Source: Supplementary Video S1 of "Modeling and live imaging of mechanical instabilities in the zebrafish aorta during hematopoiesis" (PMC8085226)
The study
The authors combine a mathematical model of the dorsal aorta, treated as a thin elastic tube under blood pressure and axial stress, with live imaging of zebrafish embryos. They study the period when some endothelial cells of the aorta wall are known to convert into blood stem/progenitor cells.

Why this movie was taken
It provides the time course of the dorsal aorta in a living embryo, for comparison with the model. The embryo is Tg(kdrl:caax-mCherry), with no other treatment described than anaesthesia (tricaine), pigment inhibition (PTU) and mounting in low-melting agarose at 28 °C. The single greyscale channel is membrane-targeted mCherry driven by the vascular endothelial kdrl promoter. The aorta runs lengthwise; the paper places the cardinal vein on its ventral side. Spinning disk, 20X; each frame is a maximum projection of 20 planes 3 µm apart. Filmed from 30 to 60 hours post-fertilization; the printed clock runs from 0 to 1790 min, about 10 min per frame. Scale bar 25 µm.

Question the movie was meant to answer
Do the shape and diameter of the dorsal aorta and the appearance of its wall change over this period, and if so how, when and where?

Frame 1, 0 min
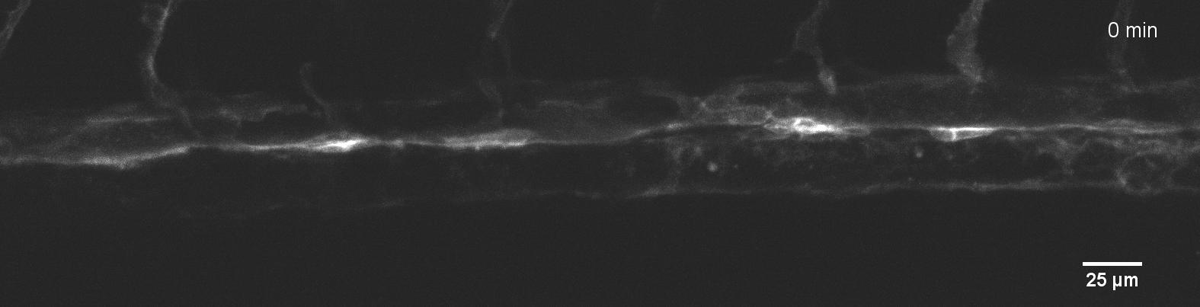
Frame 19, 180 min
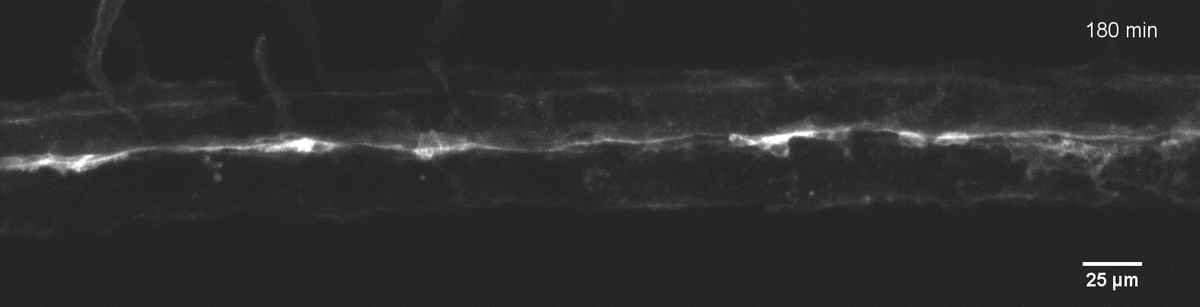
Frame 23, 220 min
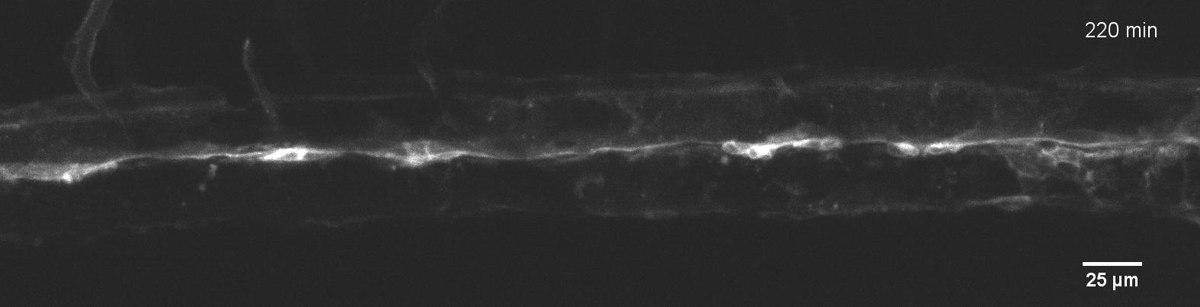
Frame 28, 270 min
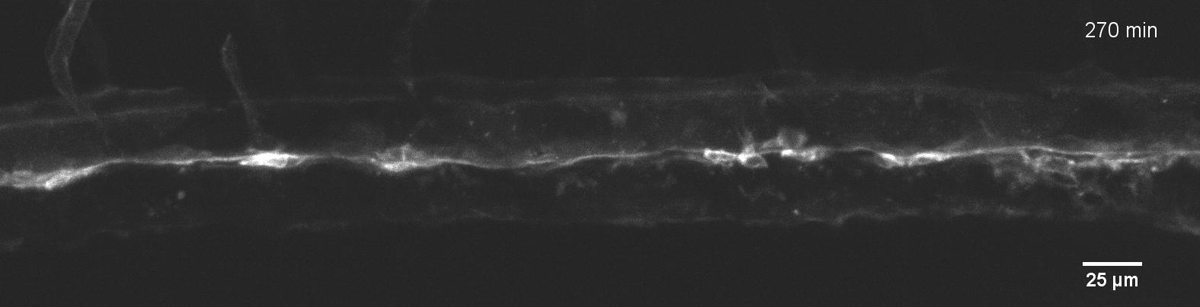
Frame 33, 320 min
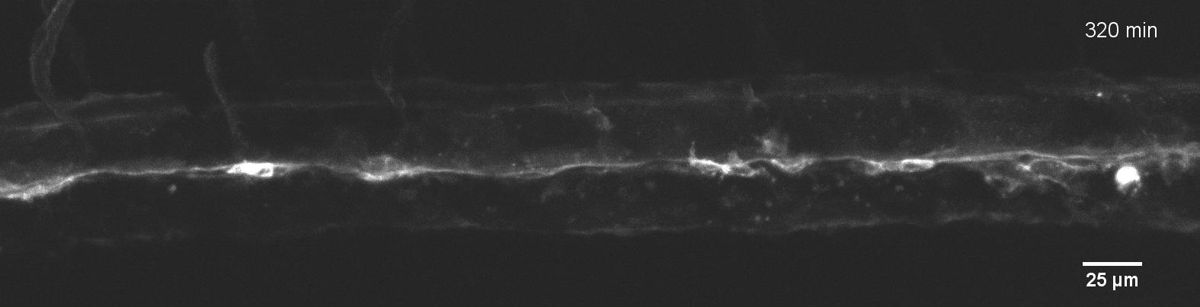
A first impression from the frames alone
Bright floor patches start in register with the intersegmental vessels. Seen: at 0-150 min nearly every thick bright floor patch lies under or just beside the foot of an intersegmental vessel or short stalk, with about one segment left without a strong patch. The notes treat the patches as possible haemogenic cells or overlap and do not mention this spacing. Known: secondary sprouts leave the zebrafish cardinal vein at about this age and pass beside the aorta. Inference: some patches may be venous sprout bases or vessel attachment sites rather than haemogenic aortic cells, or segmental cues may place haemogenic cells there. Either reading changes how later departures from these patches are interpreted.

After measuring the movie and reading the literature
Bright aortic floor patches loosely match vessel spacing
In one zebrafish embryo at about 30 hours, the bright patches along the aorta floor recur about once per body segment near the side vessels, and depth slices show one vessel foot landing on its patch, one missing it, and one that starts close and is later well apart, so what the patches are cannot be decided from this movie.

The needed test, many embryos with blood-cell and vein markers, cannot be run here: all four movies show one embryo. What follows is a description of that embryo.

The zebrafish aorta makes its first blood stem cells from floor cells between about 30 and 60 hours. Early in this movie the floor carries thick bright patches, which the first reader saw lying under the side vessels. The spacing is real but the register is loose. Patches and vessels recur every 60-79 um, with one 97 um patch gap. Patches lie on average 5-9 um from a vessel in frames 1-16, against 17-22 um at random. Two rows with the same period can match by one lucky phase, and when the rows are slid rigidly only 2 of 9 tests, both on the same frame, fall below 0.05. The supposedly empty segment has a dim patch and a roof vessel.

Depth gives a mixed answer. Bright stalk shafts lie on the far flank, 25 um or more below the patches, which first looked decisive. Their feet, however, slope inwards. Traced to the floor at 30 hours, one of three feet misses its patch by about 31 um, one meets the deep edge of its patch, and one comes within a plane or two. At 36.5 hours the first is still apart, the second still lands on its patch, and the third is 14 um away. The time-lapse agrees: patch 2 keeps its offset for 9 hours, while patch 3 slides about 20 um relative to its stalk. Contact is seen; attachment, and whether the patch belongs to aorta or vein, is untested.

Two other patches, whose stalk feet were not traced, break into outlined cells that round and hang below the floor by 270-520 min, as expected of haemogenic cells, though no marker proves it.

The ordinary account is preferred at about even odds. A runx1 reporter study counts about 18 haemogenic cells per embryo and cites a side-vessel sprout every two or three aortic cells, so near-segmental spacing needs no special cue. Sprouts from the vein appear at this age anyway. A segmental cue, perhaps linked to somite-derived cells, and sprout contact at patch 2 both remain open.

In the parts read, the source paper does not report the register, and literature searches found no direct statement of it. What is left as new is a single-embryo register that loosens with time.

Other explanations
1. Some patches are venous sprout bases or vessel attachment sites (about 20%, for patch 2 mainly). For: pair 2 meets in 2 of 2 stacks and its offset stays +4 to +10 um for 9 h; pair 3 is within a plane or two in S2. Against: pair 1 is apart in 2 of 2 stacks; pair 3 is 14 um apart in S3; patches 4 and 5 break into cells. Their stalk feet were not traced. Contact at 3 um steps does not show attachment.
2. A segmental cue (somite, roof vessel, flow) places floor cells (about 25%). For: 60-79 um spacing; roof vessels within about 9 um of four S2 patches in depth, though on the opposite wall. Against: one embryo, 5-7 patches, 2 of 9 rigid-shift tests below 0.05, no lineage marker.
3. Projection overlap or brightness artefact (about 5%). Against: patches are compact in single planes. Overlap of aorta floor and vein roof may still add brightness.

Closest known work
Nearest: PMC6687740 (opened, passages): about 18 runx1-high cells per embryo; most if not all floor cells haemogenic; side-vessel sprouts every 2-3 aortic cells. Same: a ratio that predicts near-segmental floor cells. Differs: no patch-to-vessel positions in the passages read. Left as new: only the measured register and its loosening, in one embryo.
PMC6737902 (opened, passages): secondary sprouts leave the vein at about 30-32 hpf. Same: age. Differs: not about the aortic floor.
PMC10495111 (opened, passages): 1-2 somite-derived endothelial cells per somite. Same: segmental supply. Differs: no patches or register.
PMC6105311 (opened, passages): EHT mechanics on unwrapped aortas; no register found.
PMC11136496 (opened, passages): two emergence types; no register found.

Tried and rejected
My first-draft claim that depth rules out sprout bases in general: withdrawn. It used shaft depths; tracing the feet shows pairs 2 and 3 reaching their patches in S2. Late-frame correlations (r 0.58-0.78, frames 100-180): rejected, floor tracking failed. Micrometre values of a check: rejected, scale bar misread. Independent-patch p values: reported but not relied on. Tracks of patches 4 and 5 after about frame 40: not used, patches fragment. Cannot be run here: many embryos, lineage markers, separate arterial and venous reporters.

